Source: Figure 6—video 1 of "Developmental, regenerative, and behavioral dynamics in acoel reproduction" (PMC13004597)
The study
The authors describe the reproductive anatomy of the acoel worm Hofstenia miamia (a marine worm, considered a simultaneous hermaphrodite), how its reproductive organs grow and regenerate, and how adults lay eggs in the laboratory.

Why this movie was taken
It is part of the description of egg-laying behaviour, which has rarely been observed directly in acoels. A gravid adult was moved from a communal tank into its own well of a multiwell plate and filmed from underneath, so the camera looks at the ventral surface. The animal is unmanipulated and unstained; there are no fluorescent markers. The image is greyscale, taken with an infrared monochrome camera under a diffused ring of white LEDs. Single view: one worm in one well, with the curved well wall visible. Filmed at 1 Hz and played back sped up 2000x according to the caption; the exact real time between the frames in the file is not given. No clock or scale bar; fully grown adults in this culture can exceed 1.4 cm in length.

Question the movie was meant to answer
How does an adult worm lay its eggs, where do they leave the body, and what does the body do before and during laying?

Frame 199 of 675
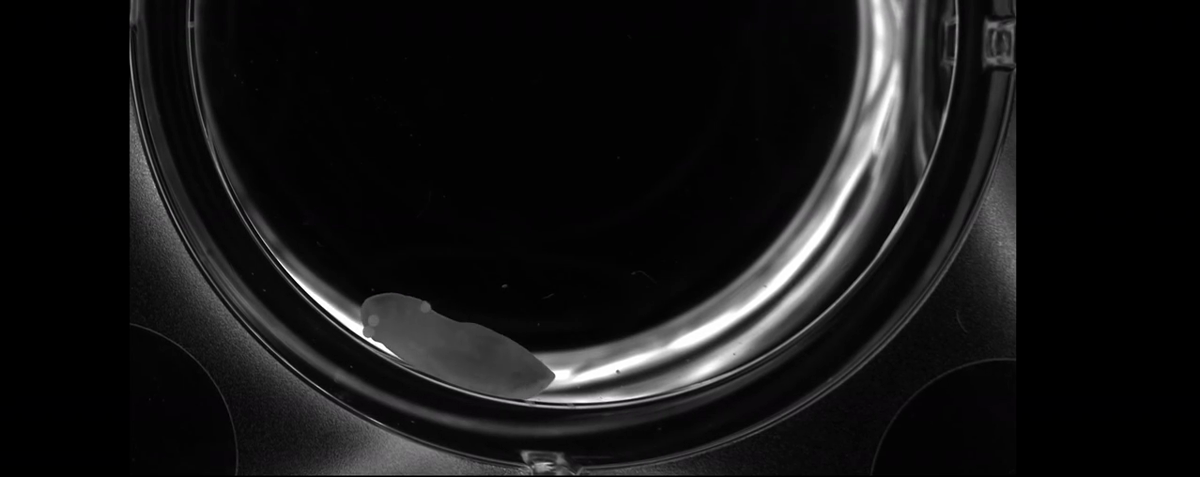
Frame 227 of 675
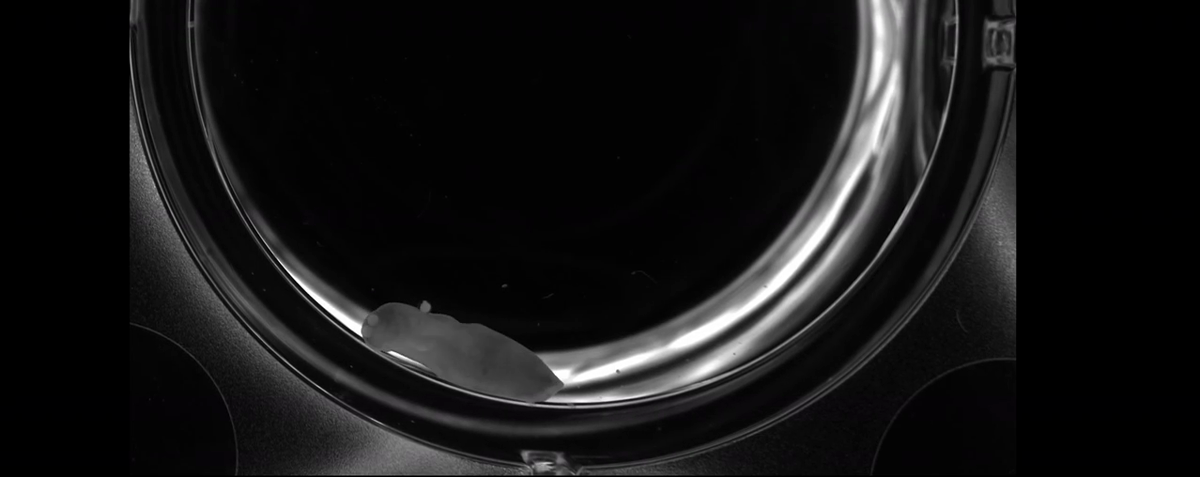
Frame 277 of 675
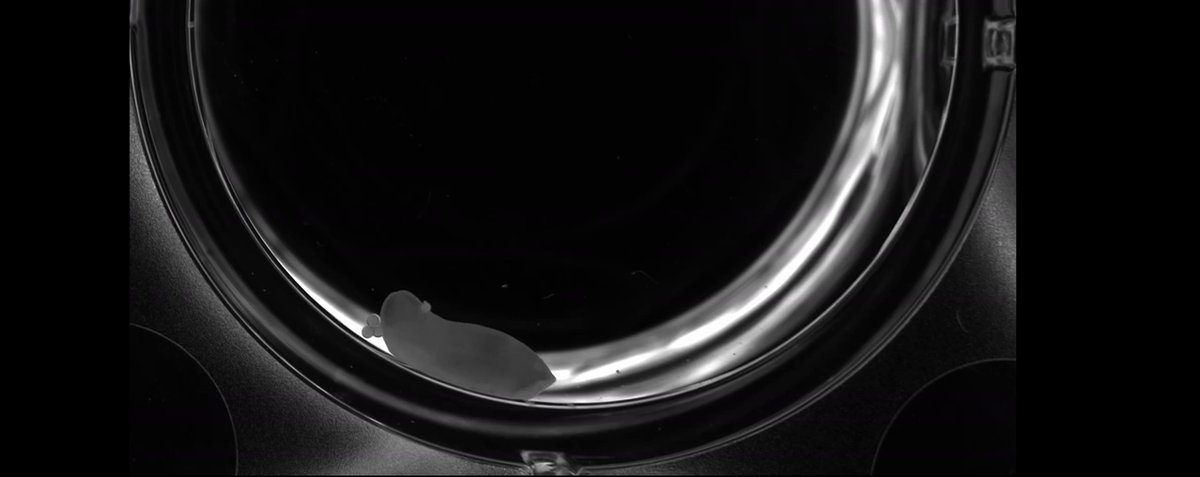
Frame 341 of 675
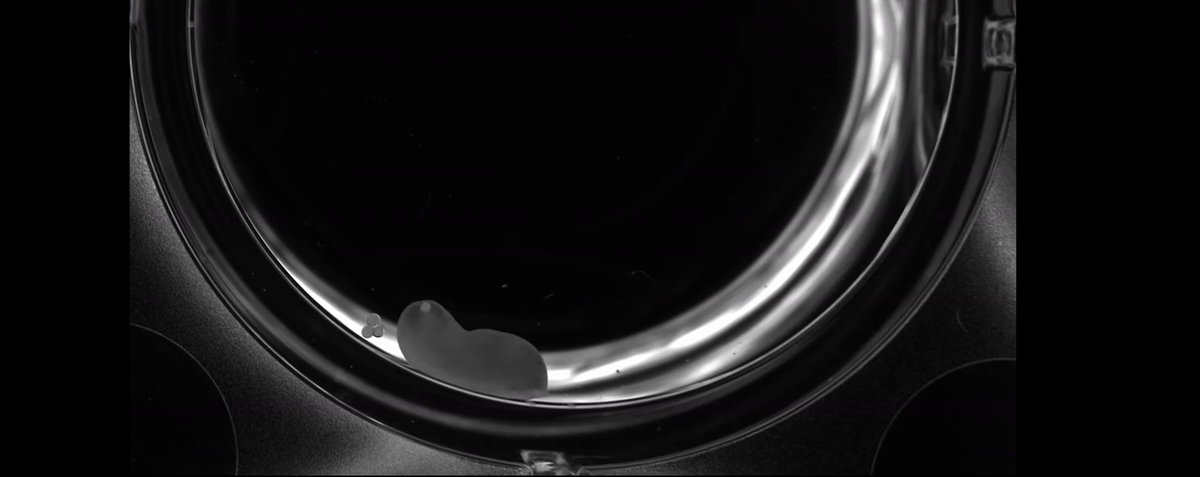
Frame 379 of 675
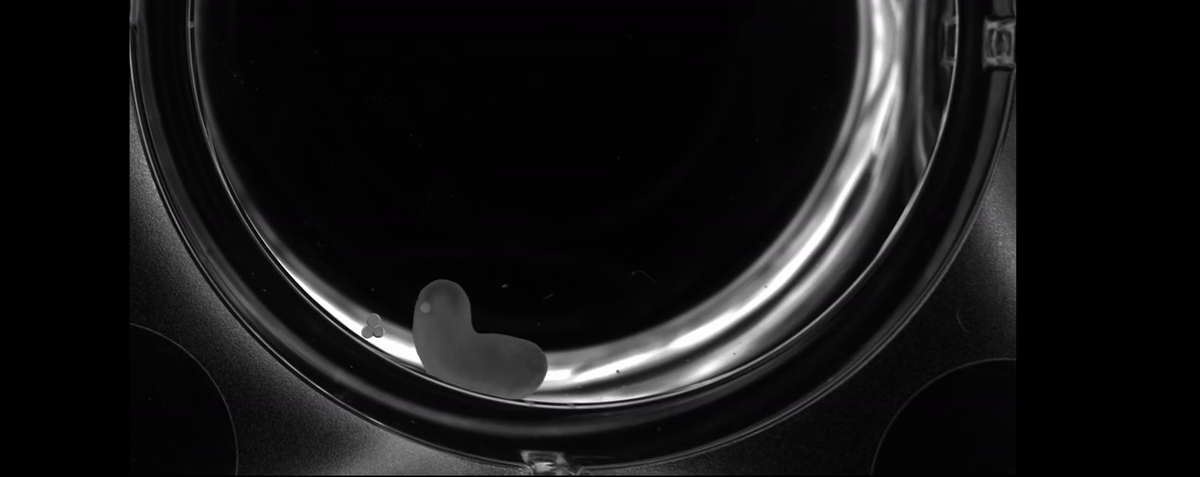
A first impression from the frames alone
Eggs appear blurred near the head tip, may shift slightly, then become sharp and fixed. The third egg is hazy at 193 and crisp at 199; the fifth is a blurred patch at 395 and crisp by 404; the seventh is hazy at 500 and crisp by 517. The notes record a shift of less than half an egg width before fixing for the fifth to seventh, including movement of the seventh toward its neighbour while the head moved the other way. Inference: the blurred stage is an egg seen through tissue in the pharynx or mouth, and sharpening marks its arrival on the floor. Repetition at the head end is the movie's best evidence for an oral route, but the opening is not resolved, and the male gonopore lies close behind the mouth.

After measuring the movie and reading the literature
Worm's eggs blur, then sharpen, near the mouth
Most eggs this marine worm lays first show as a faint, soft-edged spot just behind the tip of the head and turn bright and sharp on the dish floor within about half a minute, which fits the paper's own report that eggs leave by the mouth, although this film cannot show the opening itself.

The test that would settle the question, seeing the opening an egg passes through, cannot be run on this film. What follows is about one worm and nine layings.

The observation holds in 7 of 9 events. Eggs 2, 3 and 5 to 9 begin as pale, soft spots near the head tip and end as crisp discs; egg 4 is lost in wall light and egg 1 is distinct at its first kept frame. In the five eggs measurable throughout, edge gradient rises two- to three-fold, for example egg 5 from 5.5 to 18.5 over frames 395-407 and egg 7 from 6.8 to 16.0 over 497-505. Neighbouring-frame blending does not explain it. Four of seven eggs shift by 2-4 px, up to a third of an egg, and three hardly move.

Does the haze mean overlying tissue? I compared each egg's onset with the same egg later covered by the head. The first onset frame was softer than every later one in 5 of 6 eggs; egg 8 failed, egg 5 had only three later frames, and eggs 5 and 6 overlapped by the second sample. So tissue or lips are likely, but focus and mucus remain possible.

Two attractive additions did not survive. Eggs 6 and 7 moved straight towards a neighbour, egg 5 weakly, and egg 9 away, so a placement nudge is not shown. A bright patch behind the head is visible by eye at six events, but three automatic measures did not show time-locking, so I do not use it.

The exit remains inferred. Eggs 6 to 8 appear 11-13 px from the outline, about 5% of body length, and the male gonopore lies immediately behind the mouth. Sharpening shows arrival on the floor, not which opening was used; the first reader said as much.

The paper already reports the event: 25 of 25 eggs from three worms left by the mouth after loading into the pharynx, and the mouth places each egg. Figure 6A shades egg 1 of this film in the pharynx and at the mouth. The finding is therefore a visual detail of a published headline, with nothing new left but numbers. Xenoturbella, a relative, instead spawned through body ruptures.

By-product, inferred: Figure 6A postures matched to the film give about 4 s per unique frame, so haze lasts roughly 25-40 s, and the captioned 2000x seems about twenty-fold high if playback is 30 frames/s.

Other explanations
1. Male gonopore exit, about 5%. For: it lies immediately behind the mouth, within position error here. Against: authors report 25 of 25 eggs from 3 worms by mouth, with pharyngeal loading. Not excluded by these pixels.
2. Transient tear or separate pore, about 2%. For: breaks reported in other acoels. Against: nine layings at the head with no damage visible at this resolution.
3. Focus change as an already released egg settles, about 15% as main cause, compatible with oral laying. Against: brightness also rises, and egg 2 stays dim for several unique frames. No focus series exists to test it.
4. Mucus or head tissue over an egg just placed, about 13%. For: later covered eggs sometimes reach onset-like softness (egg 8, egg 6 in 33%, egg 5 in 3 of 3). Against: the first onset frame is softer than all later ones in 5 of 6.
5. Frame blending or compression, under 3% (crisp outlines in the same frames).

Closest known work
PMC13004597 (opened), the source: same movie, same conclusion, 25 of 25 eggs by mouth. Left over here: only numbers for the haze, sharpening and small shift; nothing new in biology. PMC9938242 (opened): Xenoturbella bocki releases gametes through body ruptures, not the mouth, on induction; a different animal and route. Older acoel reports (Apelt, Costello and Costello, Watzin, Steinbock) known only as cited in the source. Four searches found no other open paper on oral laying in acoels.

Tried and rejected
Sigmoid disc fits unstable near wall and neighbours. Bright-patch timing: three automatic attempts failed or were negative (a check, p = 0.28; a check, p = 0.67), none recovering patches visible by eye, so they count neither way and the patch is dropped as evidence. Directed placement toward neighbours: 2 of 4 clear, 1 weak, 1 opposite, dropped. Frame blending rejected. Egg 3 after 197 and most of egg 4 unmeasurable. Outline distances for eggs 1, 2 and 5 in a check not used (bad contour or wall side). Shift sizes differ between template widths by up to about 1.4 px.

